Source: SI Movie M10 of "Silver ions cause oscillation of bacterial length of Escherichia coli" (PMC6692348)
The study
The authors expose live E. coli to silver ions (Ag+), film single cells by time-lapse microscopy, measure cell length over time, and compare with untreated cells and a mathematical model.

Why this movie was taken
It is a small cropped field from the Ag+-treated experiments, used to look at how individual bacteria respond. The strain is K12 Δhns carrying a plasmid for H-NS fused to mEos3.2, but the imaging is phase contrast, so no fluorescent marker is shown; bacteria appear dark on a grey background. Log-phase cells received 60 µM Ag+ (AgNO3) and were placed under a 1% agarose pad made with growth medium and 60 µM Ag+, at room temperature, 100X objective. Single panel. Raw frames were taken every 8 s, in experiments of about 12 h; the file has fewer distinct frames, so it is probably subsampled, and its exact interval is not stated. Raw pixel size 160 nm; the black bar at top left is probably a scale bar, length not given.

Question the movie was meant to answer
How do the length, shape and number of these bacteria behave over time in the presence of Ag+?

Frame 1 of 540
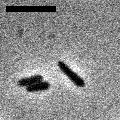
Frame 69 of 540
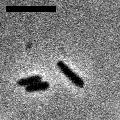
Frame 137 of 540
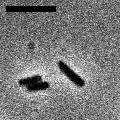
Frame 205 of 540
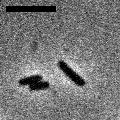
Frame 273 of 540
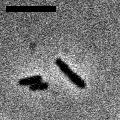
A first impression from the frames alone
Three neighbours in the same silver pad take three different courses: full recovery, slow decline, and near-static arrest. Seen: none of the three grows or divides for about 200 frames. The lone rod then resumes elongation and founds the whole microcolony. One pair member shortens and pales. Its touching partner stays dark and almost unchanged. Known: antimicrobials often give heterogeneous single-cell outcomes, and silver can produce a long lag followed by near-normal growth in bulk culture. Inference: the two pair members share one local silver environment, so their different fates point to cell-intrinsic state, such as initial silver load, export capacity, cell-cycle stage or prior damage. The recoverer is the longest founder at frame 1; surface-to-volume ratio or chromosome copy number could matter, but n=3.

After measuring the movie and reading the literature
Silver-treated neighbours: regrowth, sudden shrinkage, or standstill
Three neighbouring bacteria in one silver pad met three different ends, as the source paper already reports across many cells; the one said to decline slowly in fact held its length for about three hours and then shrank abruptly, at about the time a faint spot appeared beside it.

What cannot be tested comes first: silver dose, membrane integrity, efflux and heritability were not measured in these movies, so the cause of the different fates is inference. The general result, that cells in one silver pad differ in fate, is in the source paper.

All three founders (3 of 3) do differ. The lone rod holds about 5.3 um for some 200 frames, then doubles in about 141 min and founds the colony. The upper pair member stays between about 3.5 and 3.9 um. The lower one is not a steady decliner: it holds its length through frame 130, loses about 10% by 161, then creeps down and pales. Paling follows the first drop, so that drop is not a threshold effect.

Averaged frames show a faint spot on a thread at the lower cell's pole, also present in the parent movie. Step fits place spot and length loss together at about frames 133-136, but hinge fits start the length loss some 8-13 frames earlier, and most retraction is at the other pole. Escape of contents and debris meeting the pole are about equally likely. The spot scan found none in M9. In M1 and M2 I viewed only 8 of 57 near-cell hits, and besides the known spot none showed a tether; unattached spots also appear in M2. This is one cell.

For intrinsic differences: touching cells diverge clearly in 3 of 10 M2 groups, scored by eye. Against: the other 7 did not show it clearly, and regrowth occurs in 1 of 2 independent silver fields. Length does not suffice: 2 of 8 isolated M2 cells grew, at 5.98 and 4.24 um, while 5.12 and 5.13 um cells did not, and 0 of 11 in M1; yet the longest of the eight did grow. The control field expands 2.4-fold in dark area over 120 frames, and the paper reports growth of all of about 120 cells. Mutants are unlikely from published frequencies.

The paper gives fate percentages for 99 cells, pictures this field in Fig. 2C, reports stepwise shrinkage in about 55% of shrinkers, and lists the same causes. Bulk work agrees that a surviving minority regrows. What is left as new is one faint, unexplained spot beside one shrinking cell, worth a look in the raw films but not a finding by itself.

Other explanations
1. Local silver or pad differences as main cause of fate: about 20%. For: regrowth in 1 of 2 fields. Against: 3 of 10 M2 groups diverge in contact. Not measurable.
2. Falling free silver sets when survivors restart: about 30%, can coexist with any cause. For: 2 isolated M2 growers restart at about frames 205-245 and 271-361. Against: 6 of 8 isolated M2 cells do not.
3. Resistant mutants: under 5%. PMC4356207 found two needed mutations after 6 days in wild type, and about 1e-7 even without porins, against 7% growers of 99 cells. Different strain and no re-exposure.
4. Spot is debris meeting the pole: about 45%. For: other spots appear off cells; the scan left 4 non-moving hits away from cells in M2, and an unattached spot near stack O darkens from about frames 121-150 onward. Against: visible thread and approximate timing.
5. Spot is dust or encoding artefact: under 10%.
6. Focus or display artefact for the fates: unlikely, as changes are opposite in one field; late paling could be partly optical.

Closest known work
PMC6692348 (opened, source): nearest. Same field, fate classes, stepwise shrinkage and candidate causes. Left over: lengths of this pair and the one spot.
PMC13340094 (opened, passages): bulk E. coli in AgNO3, early killing then normal regrowth of survivors; same idea of a recovering minority, no single cells.
PMC4356207 (opened, passages): E. coli silver resistance by ompR plus cusS mutation; bears on the mutant rival only.
Seen only as search entries: PMC7040691 (longer lag with silver nanoparticles), PMC11774018 and PMC5509375 (single-cell LL-37).
My searches returned no live polar ejection under silver, but they match titles and abstracts only, so that is weak.

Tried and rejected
- Search for further spots. The scan recovered the known spot in M10 and M2. M9: 0 candidates. Near-cell hits: 25 in M2, 32 in M1; I viewed the top 4 of each. Apart from the known spot, none showed a tether; one centred a cell edge with the unattached stack-O spot nearby, two followed the M1 burst cell, and the rest were edge or halo changes as cells shrank or moved. The other 49 were not viewed, so a null is not established, and M1/M2 pixels are twice as coarse.
- Trace of the stack-O spot: my window caught the cell tip, so the numbers are unusable; only the pictures are used.
- Precise synchrony of spot and shrinkage: withdrawn, because hinge fits disagree. Bootstrap ranges of one frame for length steps are too narrow to trust.
- Spot as dust: disfavoured by opposite drift.
- Merged-component lengths for the pair: replaced by tip-to-tip profiles.
- Off-target contrast at (90,100) reached -31, in the path of the expanding colony.
- Cluster darkness in N and O as neighbour effects: inconclusive.

